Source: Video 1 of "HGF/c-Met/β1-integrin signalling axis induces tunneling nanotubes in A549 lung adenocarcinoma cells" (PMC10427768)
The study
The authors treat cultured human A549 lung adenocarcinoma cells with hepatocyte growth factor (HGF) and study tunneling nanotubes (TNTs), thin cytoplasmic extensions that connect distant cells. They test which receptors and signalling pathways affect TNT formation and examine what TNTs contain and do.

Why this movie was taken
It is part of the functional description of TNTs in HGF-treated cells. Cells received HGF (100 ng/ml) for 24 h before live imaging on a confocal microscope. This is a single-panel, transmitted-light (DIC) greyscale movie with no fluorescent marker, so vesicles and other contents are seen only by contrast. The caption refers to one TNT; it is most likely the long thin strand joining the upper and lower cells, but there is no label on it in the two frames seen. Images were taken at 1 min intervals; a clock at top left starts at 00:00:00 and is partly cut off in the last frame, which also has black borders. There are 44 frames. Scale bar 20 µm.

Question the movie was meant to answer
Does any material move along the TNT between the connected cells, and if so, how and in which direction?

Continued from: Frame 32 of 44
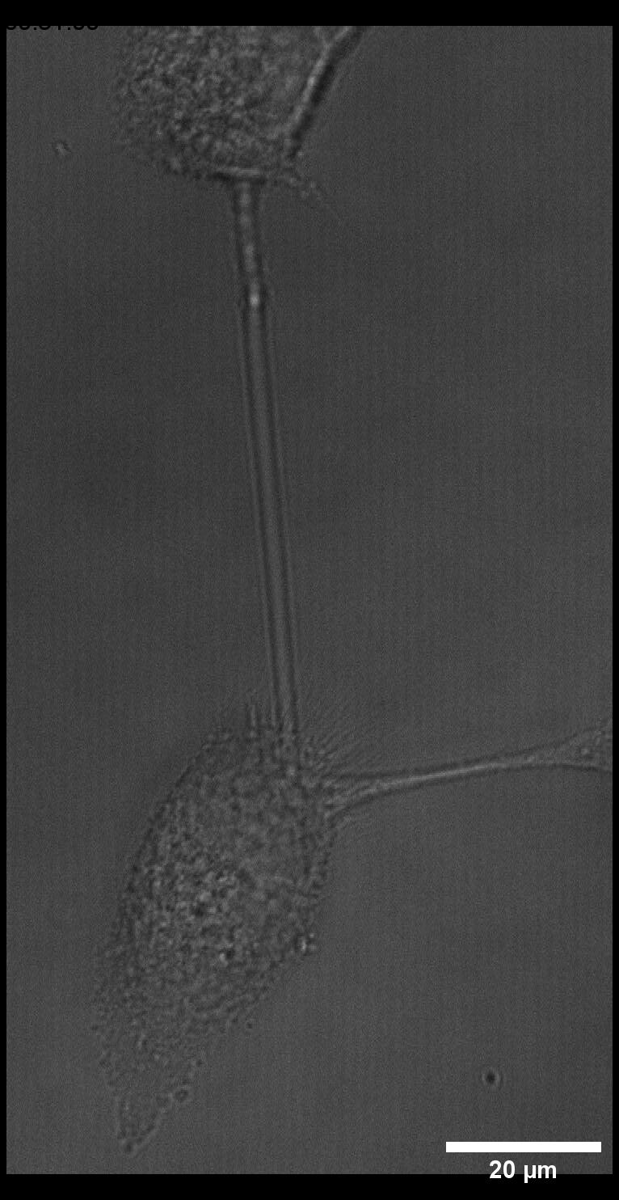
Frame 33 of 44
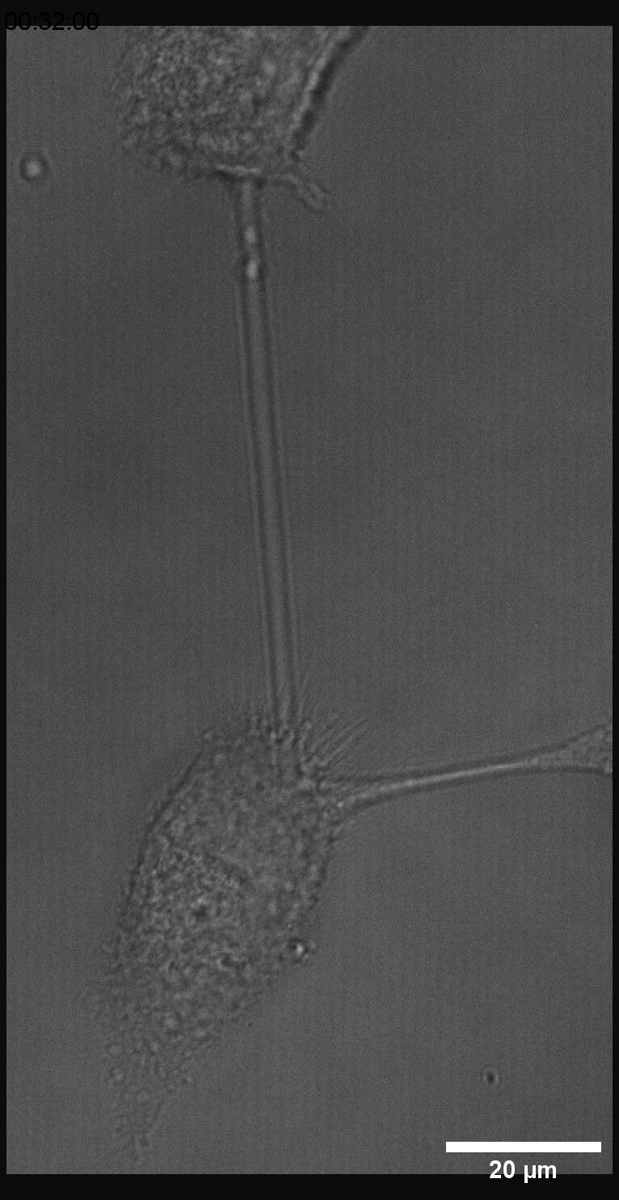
Cargo keeps closing on the upper cell, and its rear now moves faster than the items in front. The brightest granule gains almost 4 µm in this minute, against roughly 2.5 µm/min before, and sits about 12 µm from that cell. The compact body just ahead of it gains only about 2 µm, so the gap between them narrows from about 6 to 4.5 µm: the train is starting to compress. Both attachments and the strand's length hold, so the material is moving relative to both ends of the TNT. Of the two leading bodies, only a weak spot about 2 µm from the upper cell can still be made out, so the front of the train has probably reached the neck of the strand, although entry is not shown. Compression fits a narrow junction or obstacle slowing the front while motor hauling or slow cytoskeletal flow continues behind, and these cannot be separated here.

The upper cell's short process beside the TNT base now looks thicker and blunt-ended, perhaps a small ruffle or a folding filopodium. The lower cell's margins barely move. The threads between its two bridges stand out more clearly, but a focus change could account for that, so they are not evidence of new retraction.

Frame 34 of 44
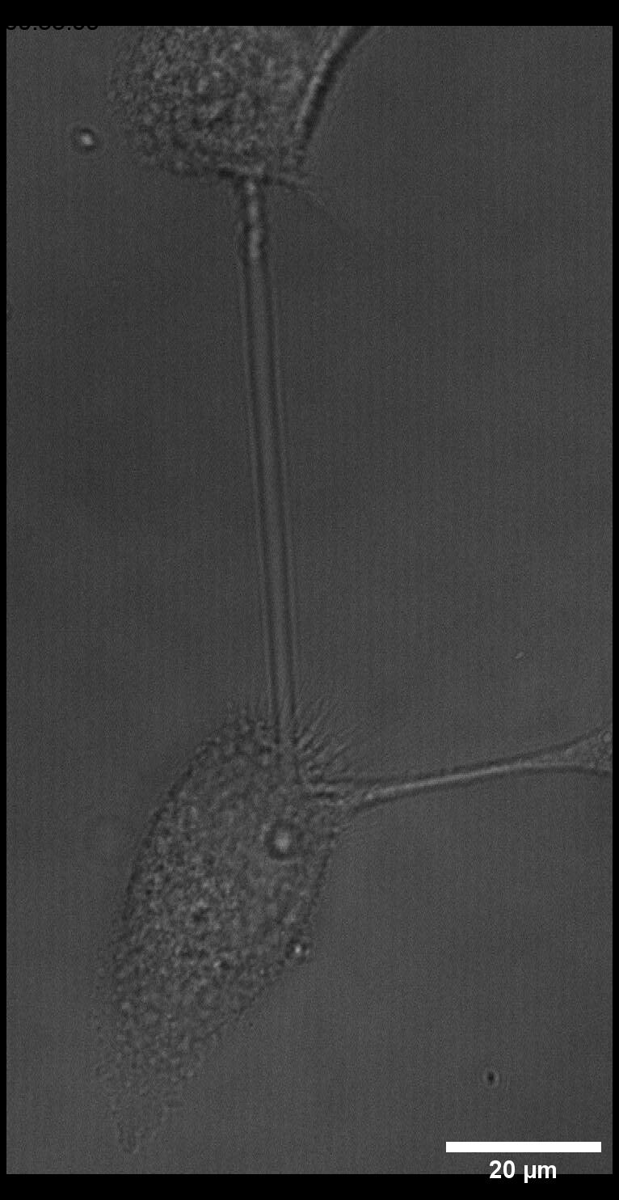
The cargo train has reached the neck of the TNT at the upper cell and is bunching there. Its trailing end advances about 2 µm this minute while both attachments hold, and four bright spots now lie only 2 to 3 µm apart, filling roughly the last 11 µm of the strand right up to the cell edge. They were more widely spaced before, so items behind are catching up with those in front, as expected if the junction is a bottleneck. No granule is seen inside the upper cell, so entry and cytoplasmic continuity remain unproven.

The upper cell's blunt process beside the TNT base gives way to a thin tapering thread, which fits a small ruffle collapsing or a filopodium straightening out.

A ringed round body about 3 to 4 µm wide appears over the lower cell. HGF can stimulate macropinocytosis, so a vacuole is possible, but its abrupt arrival and likeness to particles drifting nearby favour debris above the cell. It is not evidence of new cargo entering the TNT.

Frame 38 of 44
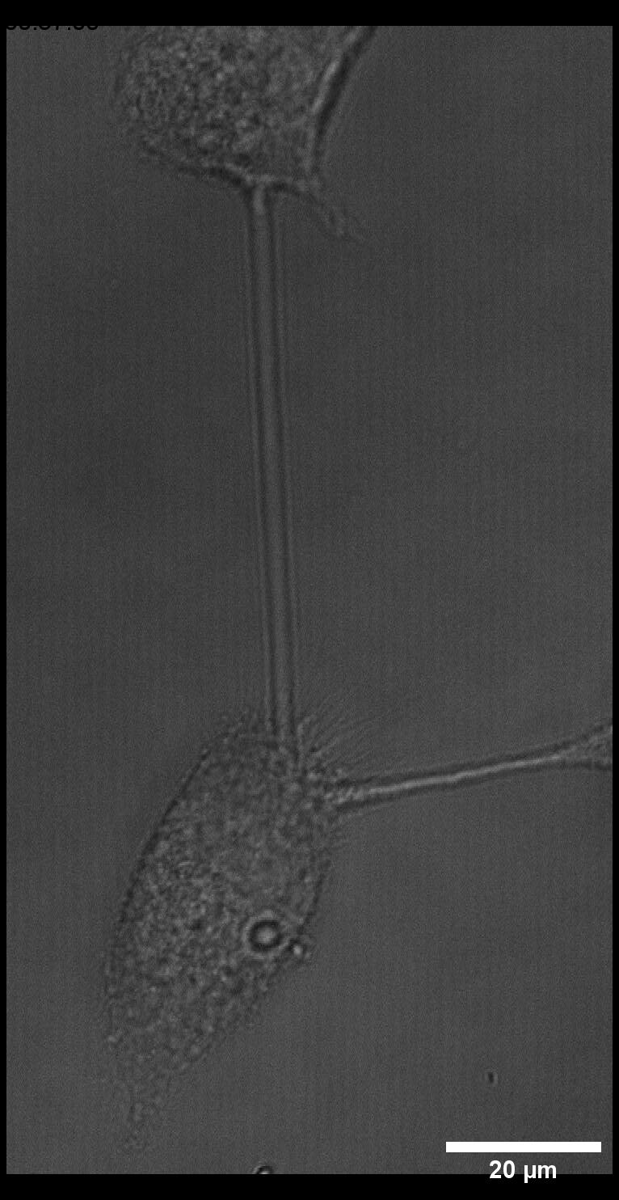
The cargo drains out of the TNT at the upper cell's junction, most likely into that cell. The rear of the bright material closes steadily on the cell, from about 11 µm away to 9, 7, 5 and finally 4 µm over these four minutes, or roughly 2 µm/min, close to the train's earlier pace. Its front does not visibly pass the junction, so the train shortens from behind as it would if items entered one after another. In the second minute a compact granule also juts from the strand's side about 7 to 8 µm from the cell, and it is gone a minute later; it may have been drawn in or have detached. A short bright core still occupies the neck at the end, so clearance is not quite complete. No item can be followed into the already granular cytoplasm, so continuity is still unproven, but gradual shortening fits entry better than sudden loss from the surface.

The rest of the TNT stays smooth, attached and straight at similar length, and its upper base now flares into the cell margin. Beside it, the upper cell's process extends and broadens into a frayed protrusion, probably actin-driven. The ringed body vanishes, and a similar one appears elsewhere over the lower cell, supporting debris over a vacuole.

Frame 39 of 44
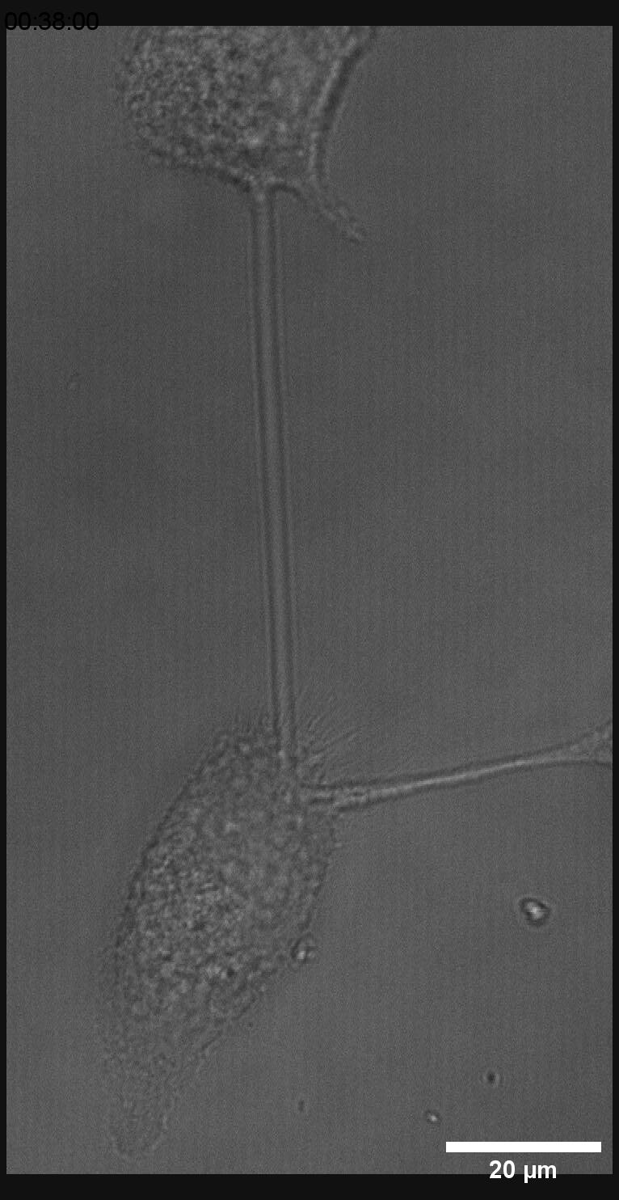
The last bright material leaves the TNT's neck, and the bridge is now empty but still connected. The short core left beside the upper cell shrinks to a faint spot in the final 2 µm, much as the neck has looked at other times without cargo there, so delivery at the junction seems finished. It still cannot be shown that the cargo entered the cytoplasm. The shaft remains smooth, straight and similar in length, with both ends attached and no granule re-emerging from the upper cell. No new swelling appears at the lower base, so transfer so far looks like one discrete train rather than a steady supply.

The upper cell's frayed protrusion beside the TNT gathers into a narrower, blunt-tipped process of similar length, perhaps as its filopodia bundle or fold together. The lower cell's far tip changes from ragged to a broader, rounded lobe, possibly by actin-driven spreading, although a focus change may exaggerate this. The ringed body over that cell is gone within the minute, further favouring debris over a vacuole.

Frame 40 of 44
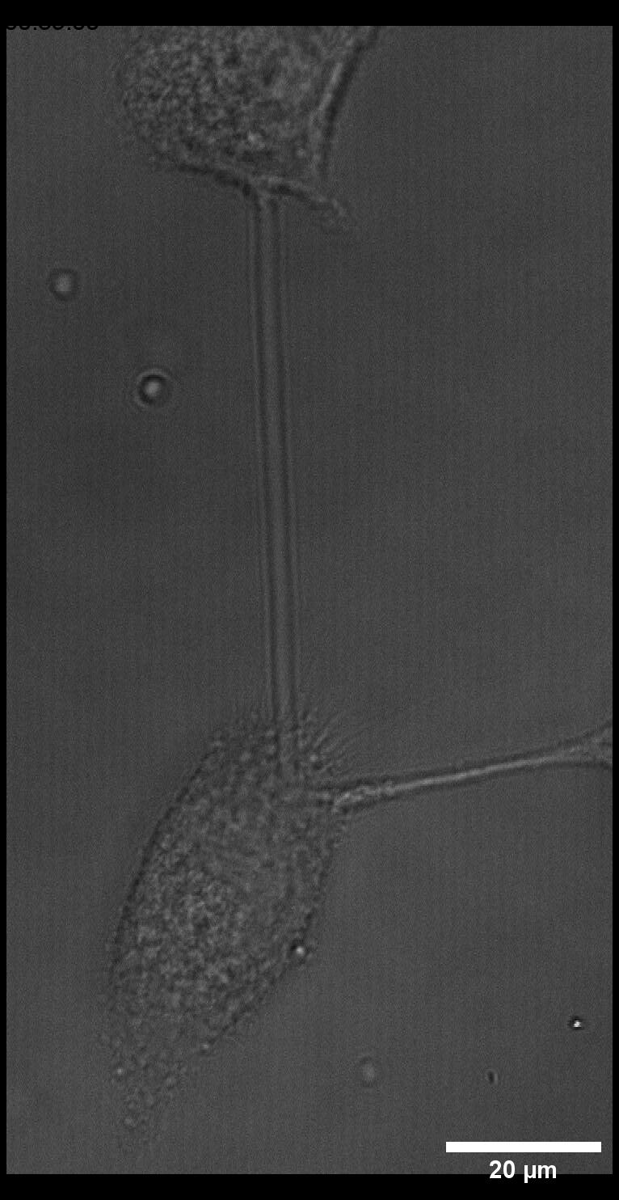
The empty TNT persists, and no second cargo train follows the first. Its shaft stays smooth and straight between unchanged attachments, with no swelling at the lower base and no granule returning from the upper cell. The bridge therefore does not break down when its cargo clears, at least over these minutes, but this adds nothing on whether the cargo entered the upper cell's cytoplasm. New ringed bodies beside the strand are free in the medium, not cargo.

The upper cell's process next to the TNT base shortens by about 2 µm and lies closer to the cell margin, probably a filopodium or small ruffle folding back or retracting as its actin turns over.

The lower cell's far tip now looks faint and beaded instead of lobed. The focus has shifted, so neither collapse nor the spreading I suggested last time is secure. Threads around its TNT base remain, with no clear retreat of that margin.

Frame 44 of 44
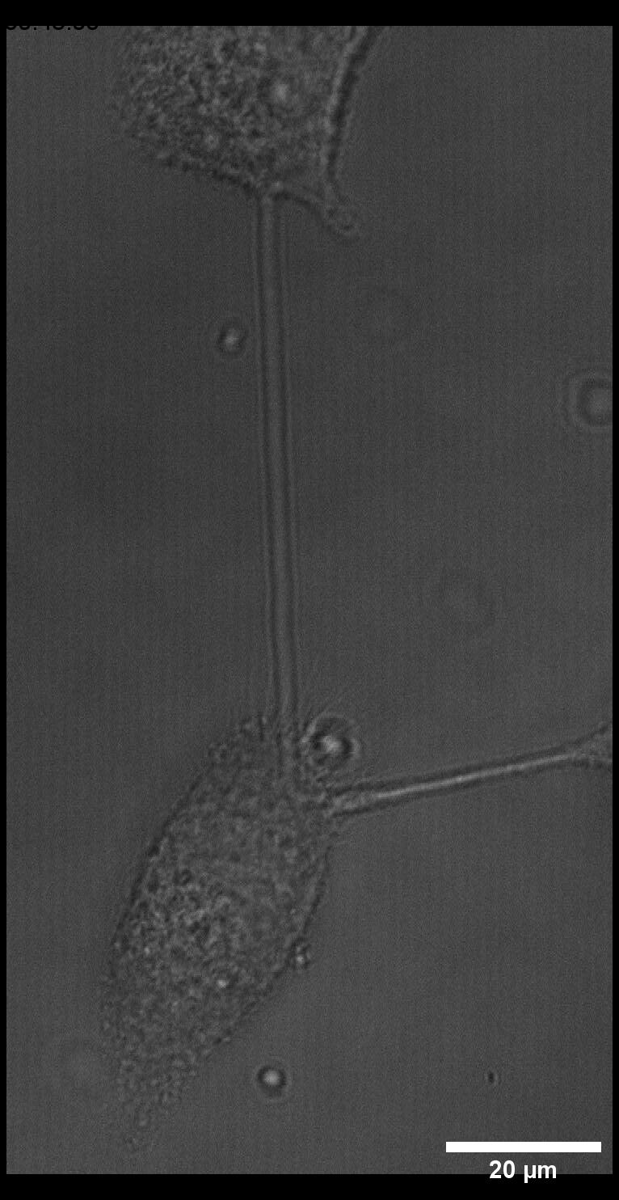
The TNT ends the movie empty but intact. Over these last four minutes its shaft stays smooth and straight, both attachments hold to within about 1 µm, and no new swelling forms at the lower base. Cargo traffic was therefore one slow train, from the lower cell toward the upper one, followed by about five minutes without visible return or resupply. Entry into the upper cell's cytoplasm and the motor or flow responsible remain unproven.

A pale round body becomes distinct inside or over the upper cell, about 12 to 13 µm from the TNT base, and keeps its place for the last three frames. It lies within the smooth oval area that is probably the nucleus, so a nucleolus brought into focus is the simplest reading; a vacuole is possible, and nothing links it to the cargo.

The upper cell's process lengthens again slightly and ends with a rounded, looped tip, probably continuing actin turnover. The lower cell's threads and far tip hold their positions. The ringed body beside its TNT base appears only in the final frame, so it is probably drifting debris rather than new cargo.

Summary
The TNT joining two HGF-treated A549 cells stayed attached at both ends throughout about 43 minutes while its contents and the lower cell changed. It began straight and about 60 µm long, with only a brighter core near its lower base. Between about 3 and 7 minutes granules lined that base and became a swelling about 9 µm from the lower cell, as the base drew back a few micrometres. From about 8 minutes the swelling moved toward the upper cell, and it resolved into a train of granules that crept along at about 1–4 µm/min, with slower spells. From about 22 minutes the lower cell drew in its sides, leaving threads that are probably retraction fibres. The TNT swung and stretched to about 70 µm without breaking. The granules bunched at the upper cell by 33 minutes and drained away there at about 2 µm/min, until the strand was clear by 38 minutes. It then stayed smooth, with no resupply. Motors or slow cytoskeletal flow could drive this movement.

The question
The movie answers this partly. Movement and direction are clear: material moves along the TNT from the lower cell toward the upper one, as one slow, beaded train without visible reversal. Frames 10–34 show it best, because the granules advance relative to both attachments, even as the lower cell retreats around frames 22–28. Frames 34–39 show the train shortening from behind against the upper cell until it is gone. Origin in the lower cell is likely, since the granules first appear continuous with its edge, but no single item is followed out of it. Arrival in the upper cell's cytoplasm is probable but unproven. Cargo identity, mechanism and whether it rode inside or on the strand remain open, as does HGF's contribution. In another movie of the same study a similar swelling on a TNT carries mitochondrial dye, so mitochondria are one candidate.

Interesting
1. Granules slowed, surged together and at times kept their spacing, far slower than continuous kinesin or dynein runs. Such speeds are not unusual for TNTs: mitochondria in thick TNTs of mesothelioma cells move stepwise at a median of about 1.4 µm/min, ranging from 0.8 to 8 (PMC11035862). In B-lymphoma cells they average about 1.7 µm/min and slow when kinesin or myosin VI is inhibited (PMC11011538). Linked cargo hauled intermittently, or slow actin flow, would fit here. I am confident of the pace, not the mechanism. Faster imaging with mitochondrial, lysosomal, actin and microtubule markers, plus acute motor or cytoskeletal inhibition, would test this.

2. Cargo advanced toward the upper cell while the lower cell retreated and the TNT stretched. The strand may gain membrane from a cell, or deform elastically, without blocking transport. Lengthening is clear, but changes in width are confounded by focus. Membrane-dye photobleaching and laser cutting would test supply and tension.

3. The granules bunched at the upper junction, and the train then shortened steadily over about five minutes instead of vanishing at once. This fits items entering the cell one after another through a bottleneck, although one granule at the strand's side may have detached. I favour entry. Photoconverting labelled organelles in the lower cell and following them in three dimensions, with electron microscopy of the junction, would decide.

